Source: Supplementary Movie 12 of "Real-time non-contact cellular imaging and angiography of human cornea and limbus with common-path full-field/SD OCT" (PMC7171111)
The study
The authors build a non-contact interference microscope (FFOCT guided by a second OCT that tracks eye position) and use it on the eyes of healthy, awake volunteers, without dye or anaesthetic.

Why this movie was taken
It is part of the limbus imaging (the border of cornea and sclera), here the inferior limbus, beneath the palisades of Vogt. There is no stain; brightness is light scattered back from a thin section. Left: FFOCT view, about 1.25 mm wide, with a clock in ms; scale bar 400 µm. The blue box is enlarged in the middle (FFOCT zoom). Top right: the same area as a signed difference of two successive camera images; in FFOCT the absolute value is taken, so one moving particle can appear as two. Bottom right: the difference image with coloured dots on manually tracked red blood cells. FFOCT images were taken at 275 per second, about 3.6 ms apart; the last frame reads 18 ms, and the short sequence may be repeated.

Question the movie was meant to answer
What can be seen of blood movement in limbal vessels without dye, and can single blood cells be followed from frame to frame?

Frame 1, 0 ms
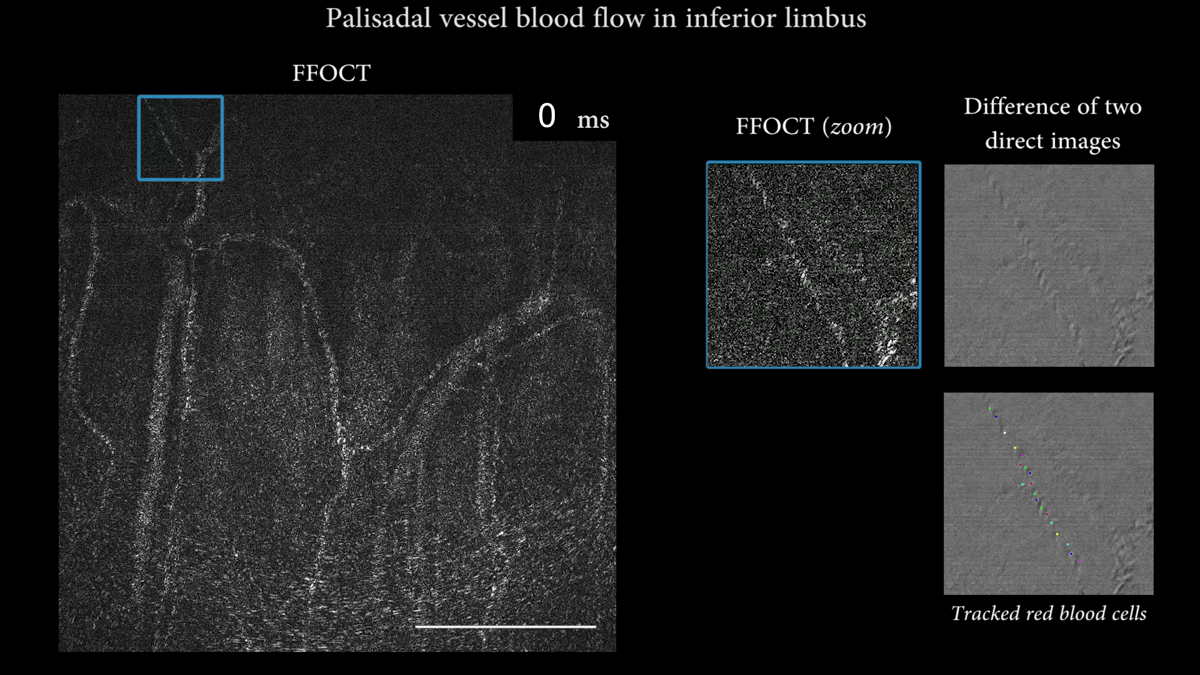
The limbus is the vascular rim of the avascular cornea. Its palisades of Vogt are ridges of stroma alternating with epithelial pegs that house corneal stem cells, and the vessels beneath supply oxygen and nutrients and carry wastes and immune cells. From other work, arterioles feed capillary loops that drain into venules, and red cells, about 7–8 µm across, squeeze through the narrowest capillaries nearly in single file. The movie asks whether these cells, as natural scatterers, can be followed over 18 ms, a small fraction of one heartbeat.

At 0 ms the network is open and filled with blood: vessels roughly parallel to one another are joined by curved, branching links, and their lumens stand out as granular scatter. A broad vessel, roughly 40 µm wide, runs beside a thinner one, probably a venule with its arteriole, though calibre alone cannot prove this. In the enlarged area, a capillary roughly one red cell wide carries a broken row of bright spots, consistent with cells separated by plasma. The difference image already indicates movement, because light-dark marks line this capillary and the neighbouring larger vessel while the surrounding stroma largely cancels. One cell can leave two marks, so spots are not a cell count, and flow direction needs the next frames.

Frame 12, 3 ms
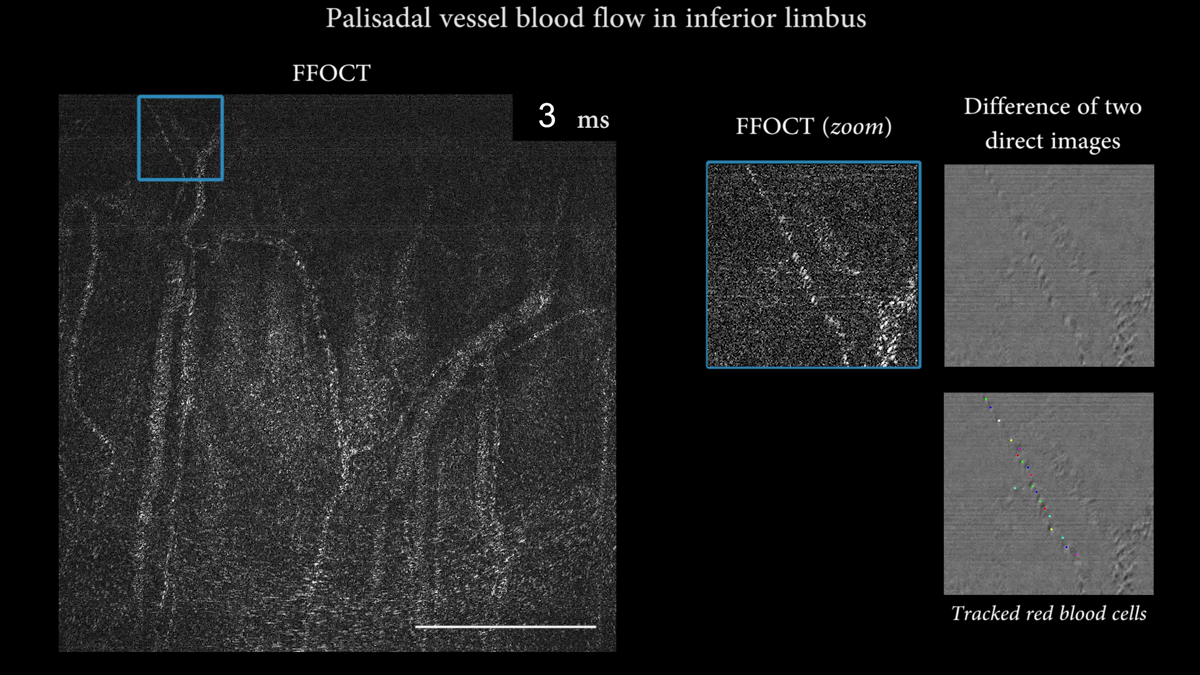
Red cells are now seen advancing along the narrow capillary, which settles the direction: away from the end nearest the Y-shaped larger vessel, toward the far end of the enlarged segment. Tracked cells have shifted about 5–12 µm, on average 7 µm or one cell length, while vessel walls and branch points hold still, so blood flow rather than eye movement explains it. The cells made this distance in two successive images, about 1.8 ms apart, so they travel at roughly 2 mm/s. The train stays uneven, with short runs of cells and gaps that are probably plasma.

In the Y-shaped vessel the cells are too crowded to follow singly, but their scatter pattern slides along both the clear arm and the stem at about 1.2 mm/s, the opposite way to the capillary. This arm therefore drains into the stem, as in a small venule, and does not simply pass blood forward into the capillary.

One tracked particle drifts about 7 µm sideways from the capillary. A faint parallel line of moving spots is probably another small vessel at the edge of the optical section.

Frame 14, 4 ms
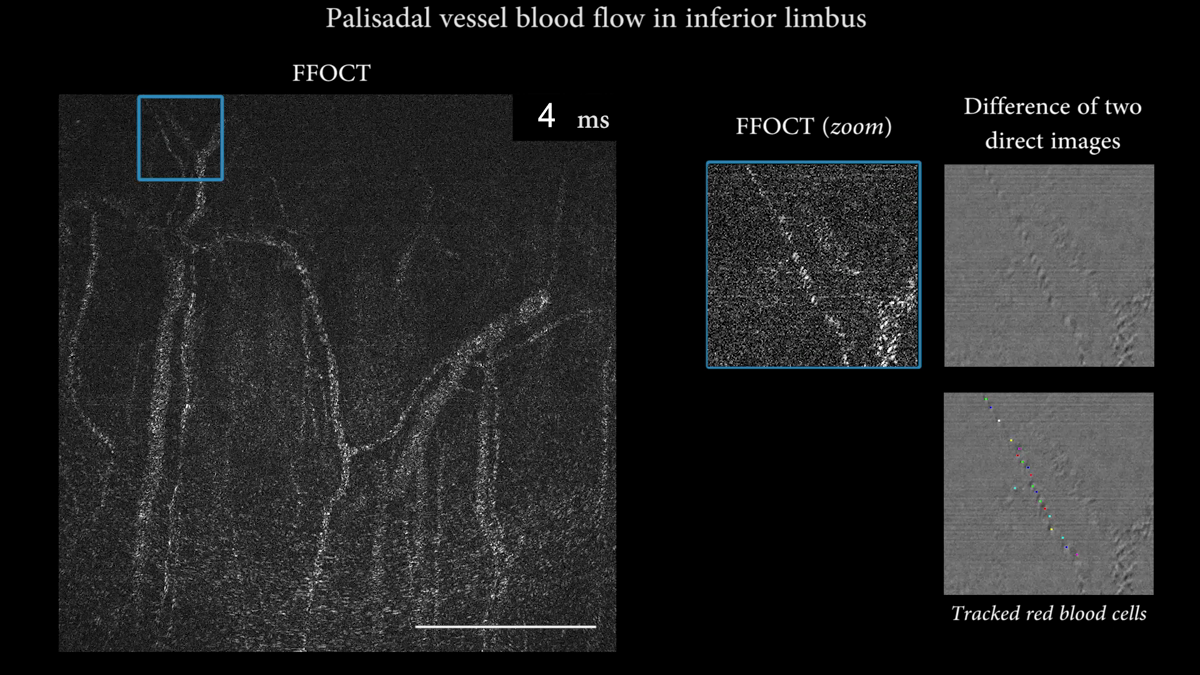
The limbal network keeps the same layout, but its blood-filled lumens now separate much more cleanly from the palisade stroma, whose hazy scatter has dropped. A millisecond or so is far too short for capillaries to open or fill, so these vessels were almost certainly already perfused. Static collagen probably cancels better in this image pair, or the section has shifted slightly in depth, while red cells keep scrambling the light inside the vessels.

This exposes real connections: a thin vessel can now be followed from beside the broad oblique vessel, along a curved path, to a Y-junction with a longer curved branch, and both meet a single stem. No single cell can be followed here, but the scatter pattern in the long curved branch slides about 7 µm toward the junction, roughly 4 mm/s, and in the stem about half as far away from it. The long branch is therefore the inflow. The direction in the thin link is not yet clear.

The enlarged capillary shows no new cell positions, so it neither refines the speed estimate nor implies that flow paused.

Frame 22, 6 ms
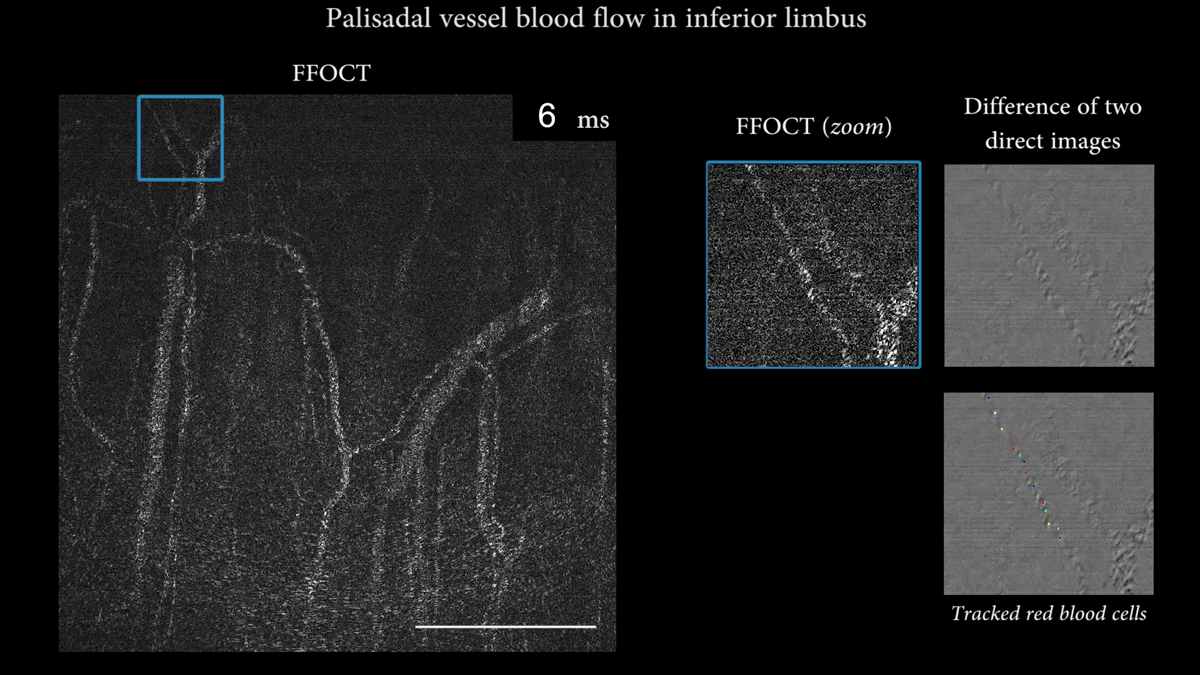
Red cells keep streaming through the enlarged capillary in the established direction. Tracked cells advance about 4–13 µm, on average 7 µm over two images, and the leading one leaves the segment. That again gives about 2 mm/s, brisk beside the mean of about 0.5 mm/s reported for human conjunctival venules [PMC6451216].

The train does not move rigidly: one cell nears the cell ahead while the gap behind it widens by several micrometres. Cells may be riding differently in the plasma, though manual marking could contribute. The tracked particle just off the capillary drifts about 5 µm further away along a faint side path before its track ends. This suggests a red cell in a tiny branch, but its split from the file was not seen.

At the Y-junction the scatter in the thin link now slides away from the junction, while the long curved branch still runs toward it. The junction therefore probably divides flow, as an arteriolar fork would. Elsewhere, one limbal vessel now shows a small loop at its end. It almost certainly entered the optical section rather than forming or opening in 2 ms.

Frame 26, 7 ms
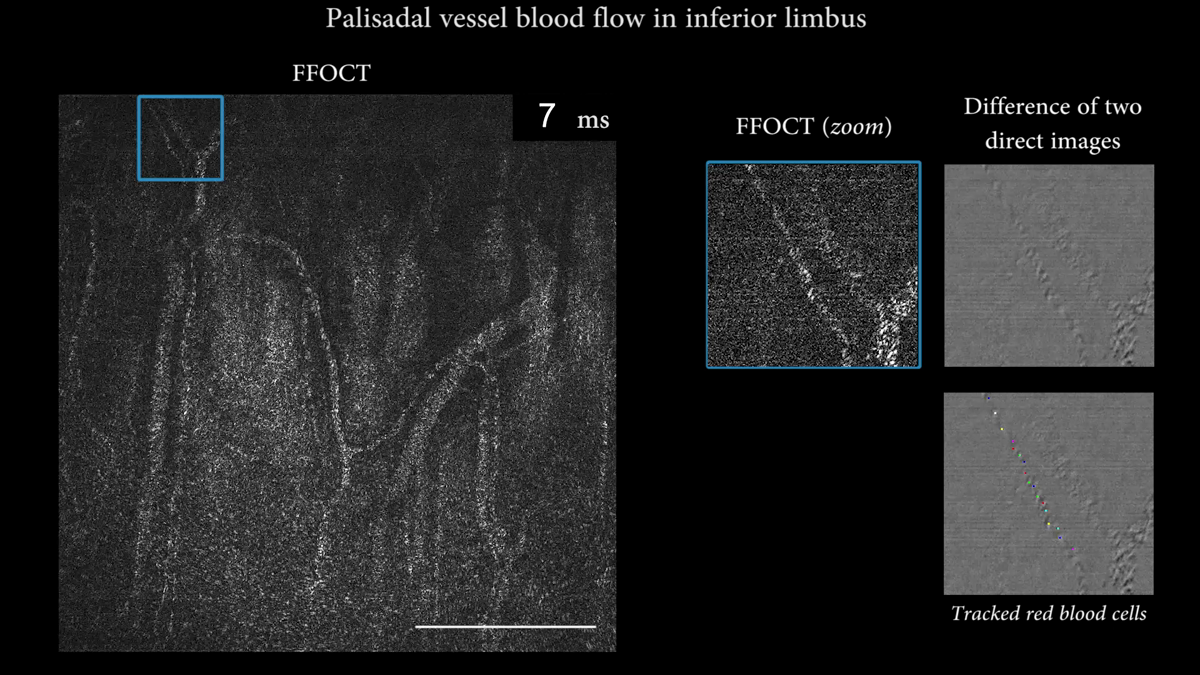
The limbal vessels stay perfused and hold the same layout while scatter from the surrounding stroma returns. Broad patches elongated along the vessels, tens of micrometres to about 200 µm wide, brighten between and around them; these are probably stromal ridges related to the palisades, though this section cannot confirm it. Collagen cannot rearrange this fast. A sub-micrometre axial movement of the eye between paired images, or a slight depth shift, would probably stop static stroma cancelling. The fall and return of this haze around fixed junctions support my earlier view that capillaries were not opening or filling. The terminal loop is fainter too, as expected of a visibility change.

Beneath the haze the blood keeps its course. The broad vessel that runs beside a thinner one carries its scatter pattern toward the enlarged area at about 1.3 mm/s, while the thinner one appears to run the other way several times faster. Opposite flow, with the narrower vessel faster, supports reading them as a venule and its arteriole. The enlarged capillary's cells do not advance, which is a held measurement, not stalled flow.

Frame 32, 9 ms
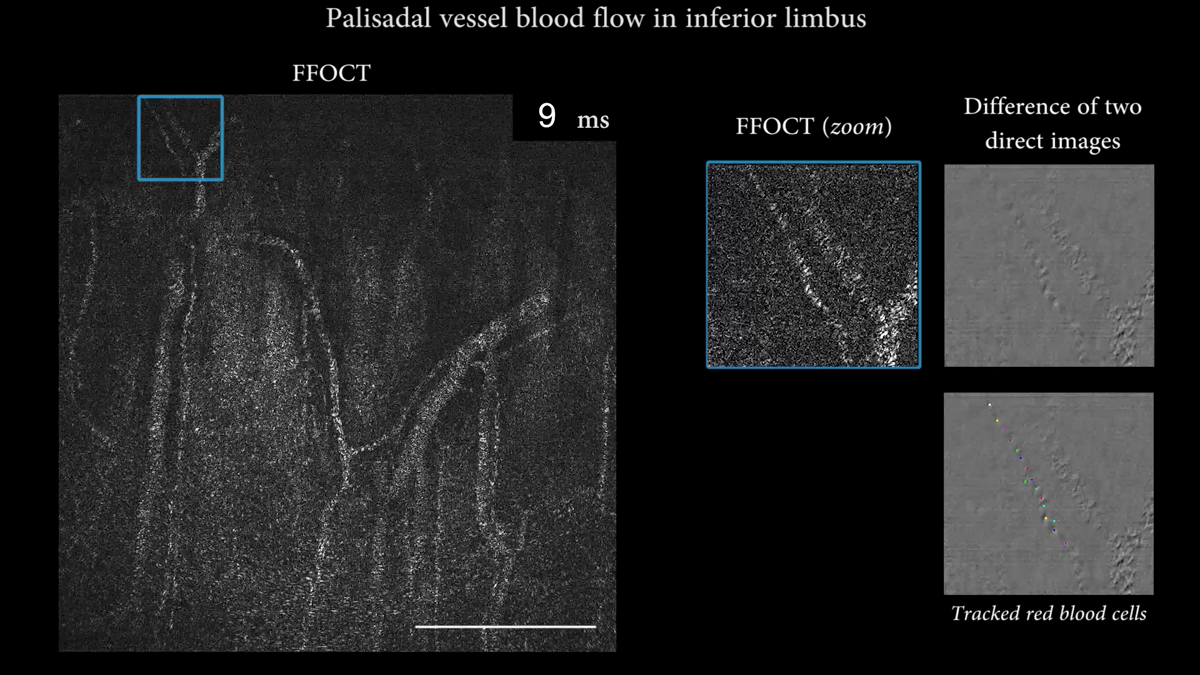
The red cells in the capillary have moved on in the same direction, mostly about 4–8 µm over two images, close to 2 mm/s. The cell that had been leading has left the segment and those behind have moved up. Spacing stays irregular, as expected of cells separated by plasma. One cell that was tracked within the file now lags and moves to its side, at the level where an earlier particle drifted away. It may be entering the same tiny branch, though the mark could be mistaken.

The faint parallel line beside the capillary now shows as a distinct band of moving scatter, several spots across, which supports my reading of it as a second perfused vessel. It reaches toward the fork of the Y-shaped larger vessel, and its scatter creeps that way at only about 0.6 mm/s, against the direction of the capillary. It is probably the other arm draining into that vessel. The tracked capillary passes alongside.

Across the limbus, the stromal haze has eased, exposing the broad oblique vessel, a small arched link beside it and a thin side vessel along the curved one. The junctions hold still, so visibility changed, not perfusion.

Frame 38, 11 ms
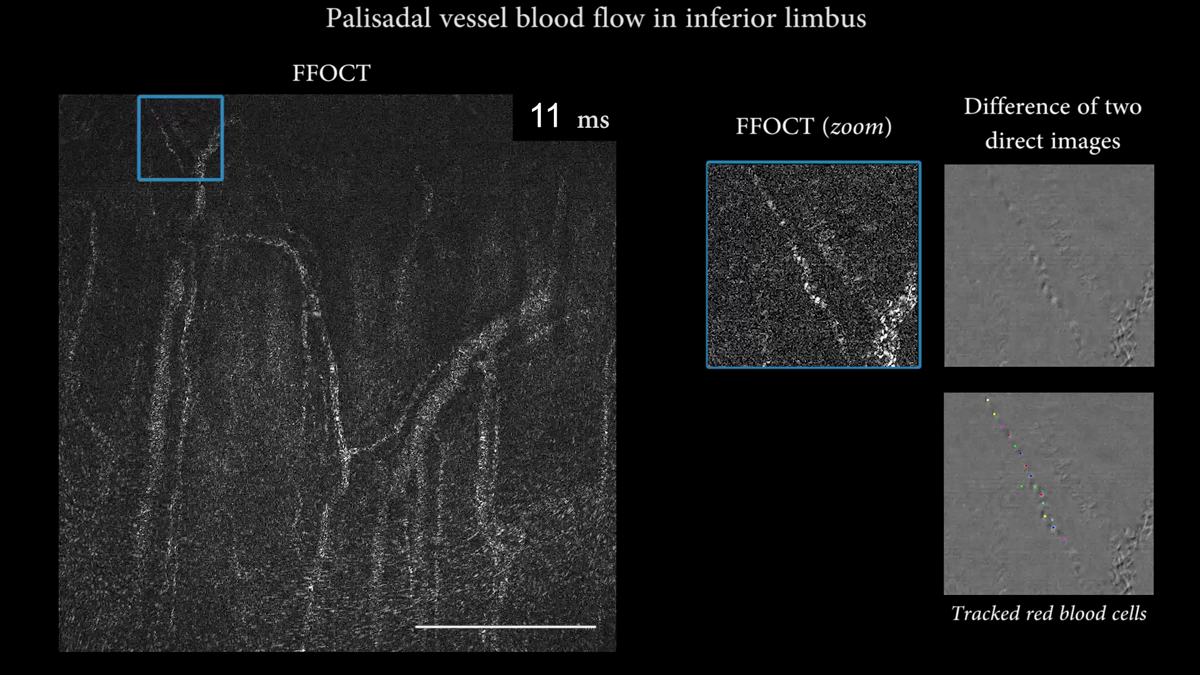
Red cells keep threading the capillary in the same direction. Those that can be matched advance about 2–6 µm, on average 3.4 µm or half a cell length, in one image of about 1.8 ms, so flow still runs at close to 2 mm/s. Their scatter now resolves into separate beads with uneven gaps, as expected of near single-file cells divided by plasma. The cell that moved to the side of the file at 9 ms drifts roughly 5 µm further off. It follows an earlier particle along the same path, which favours a tiny branch, but no continuous lumen is visible there and a tracking ambiguity cannot be excluded.

The neighbouring parallel vessel has nearly faded while the capillary stays bright, and the far end of the broad oblique vessel has blurred. Meanwhile the side vessel along the curved one, its short cross-link and some thin vessels elsewhere show better as stromal haze falls. This selective exchange, with junctions nearly fixed, favours a small depth shift of the eye over cancellation alone. The vessels probably lie at slightly different depths, so fading here does not mean that perfusion stopped.

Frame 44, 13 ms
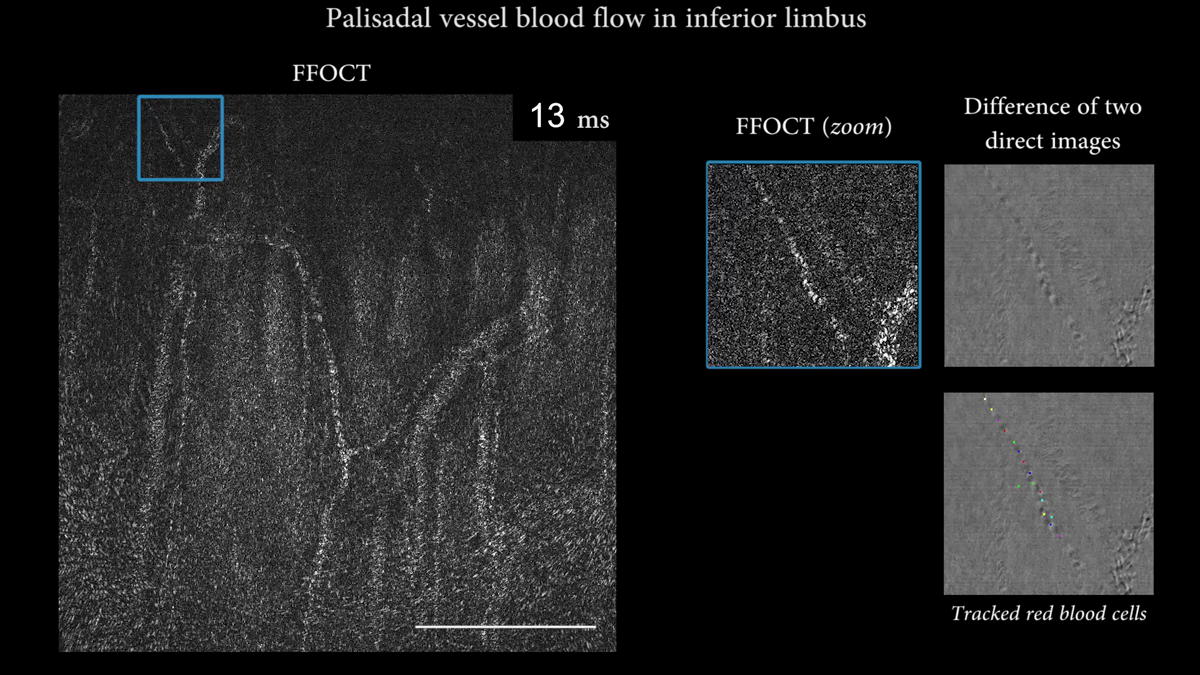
Red cells keep moving along the enlarged capillary in the same direction. Where cells can be matched, they advance about 2–6 µm, on average 3.4 µm, the same as in the previous image, so flow holds near 2 mm/s with no sign of slowing. The gap in mid-train has narrowed into a nearly continuous file, while the gap behind persists, so cells are again spacing themselves unevenly in the plasma. The particle beside the capillary edges about 2 µm further out, adding little support for a side branch.

Across the limbus, scatter from the palisade stroma has returned abruptly and has submerged the terminal loop and fine side vessels. Meanwhile, the stem below the Y-junction, previously interrupted, can now be followed as one vessel, and the junction holds still. Scatter in the curved branch still slides toward the junction and in the stem away from it, at unchanged speed. Another small eye movement, including some depth change, probably exposed the missing segment; the vessel itself was almost certainly continuous and perfused throughout.

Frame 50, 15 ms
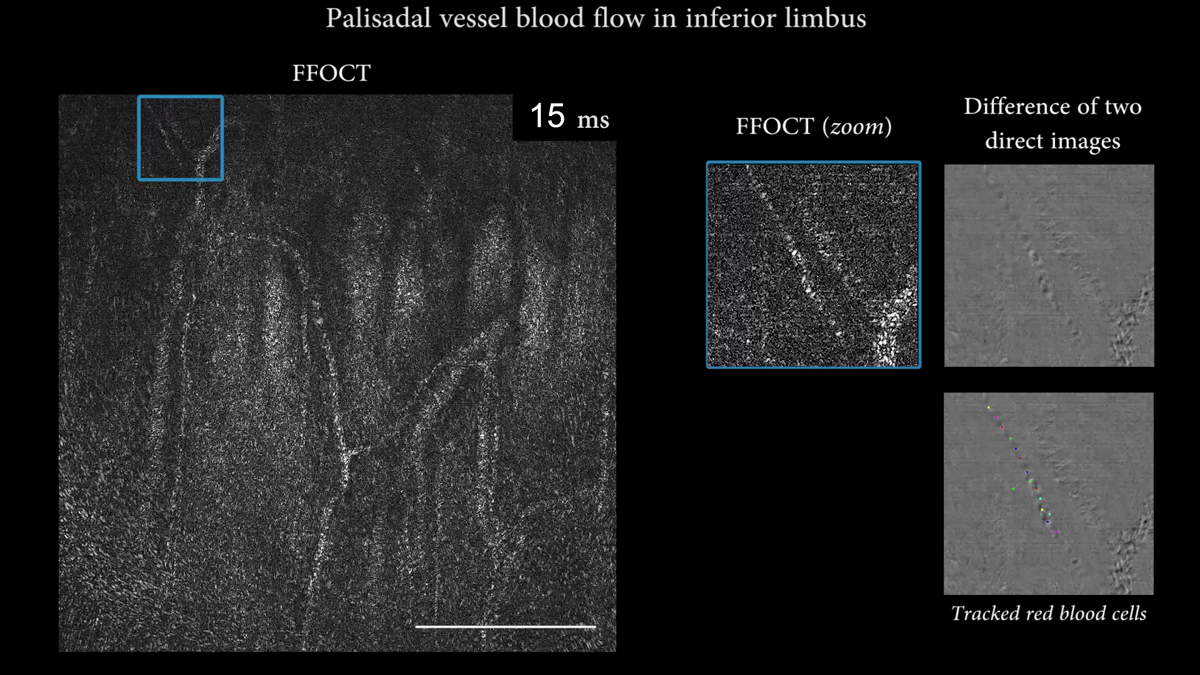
Red cells continue in single file in the same direction: matched cells advance about 2–5 µm, on average 3.4 µm, in one image. This matches the steps before it, so flow is steady at about 2 mm/s, and 15 ms is in any case too short to show the heartbeat. The side particle drifts a further 5–6 µm from the capillary and now lies roughly 17 µm from the file. As it was tracked within the file at 6 ms, and a first particle took the same path, a tiny branch is probable, though still without a visible lumen. The parallel vessel returns as a band of moving scatter reaching close to the Y-shaped larger vessel, favouring a connection.

Across the limbus, the elongated stromal patches brighten while the upper end of the broad oblique vessel disappears. A thin arch now bridges that vessel and its neighbour, and a faint curved branch emerges farther along. The Y-junction stays put, so these perfused links probably entered the section as the eye shifted in depth.

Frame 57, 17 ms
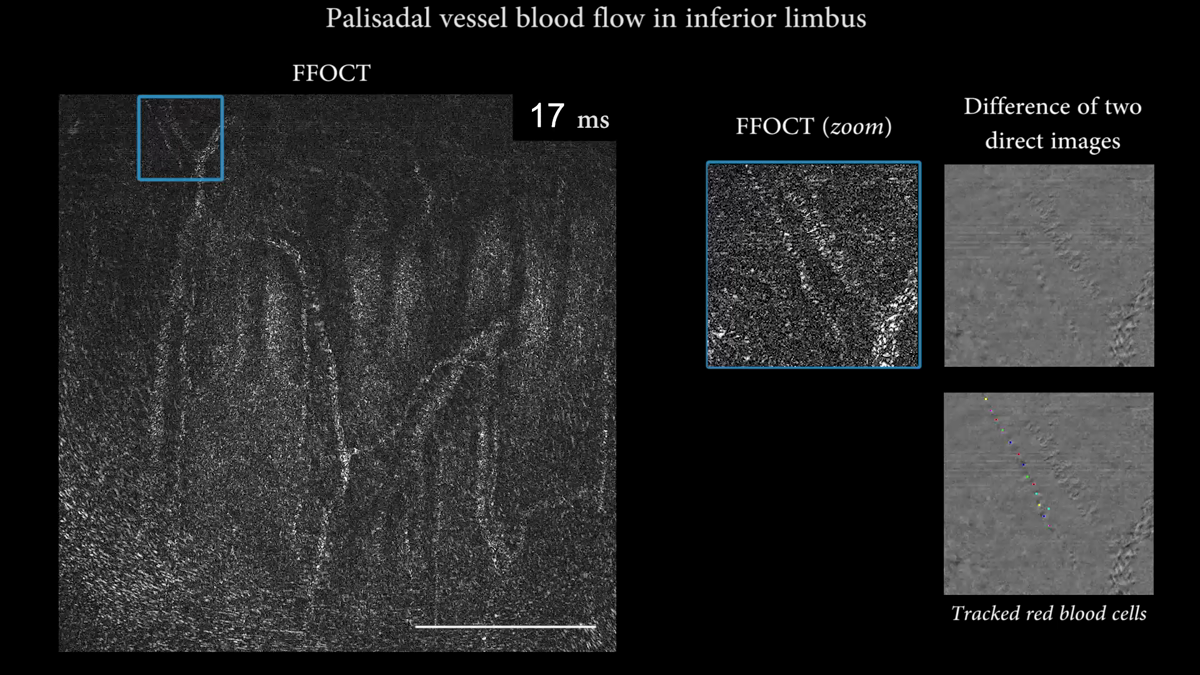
Red cells keep moving in single file in the established direction. Cells that can be matched advance about 4–10 µm, on average 6.6 µm over two images, so flow still runs at close to 2 mm/s. The spacing of the file has evened out: gaps that ranged from about 4 to 16 µm at 0 ms now mostly lie between 7 and 13 µm, though marking error could contribute. The particle beside the capillary is no longer tracked, as would be expected if it left along a tiny branch, but with no lumen seen there this stays an inference.

Scatter from the capillary weakens while its parallel neighbour stands out as a wider band of moving cells, the reverse of 11 ms. Both vessels are therefore probably perfused throughout, at slightly different depths. In this section the band stops short of the larger vessel.

Across the limbus, the terminal loop returns, a short vessel appears higher up, and the stem below the Y-junction fades in part. The junction barely moves, which again suggests that the eye shifted or tilted in depth while these vessels stayed open.

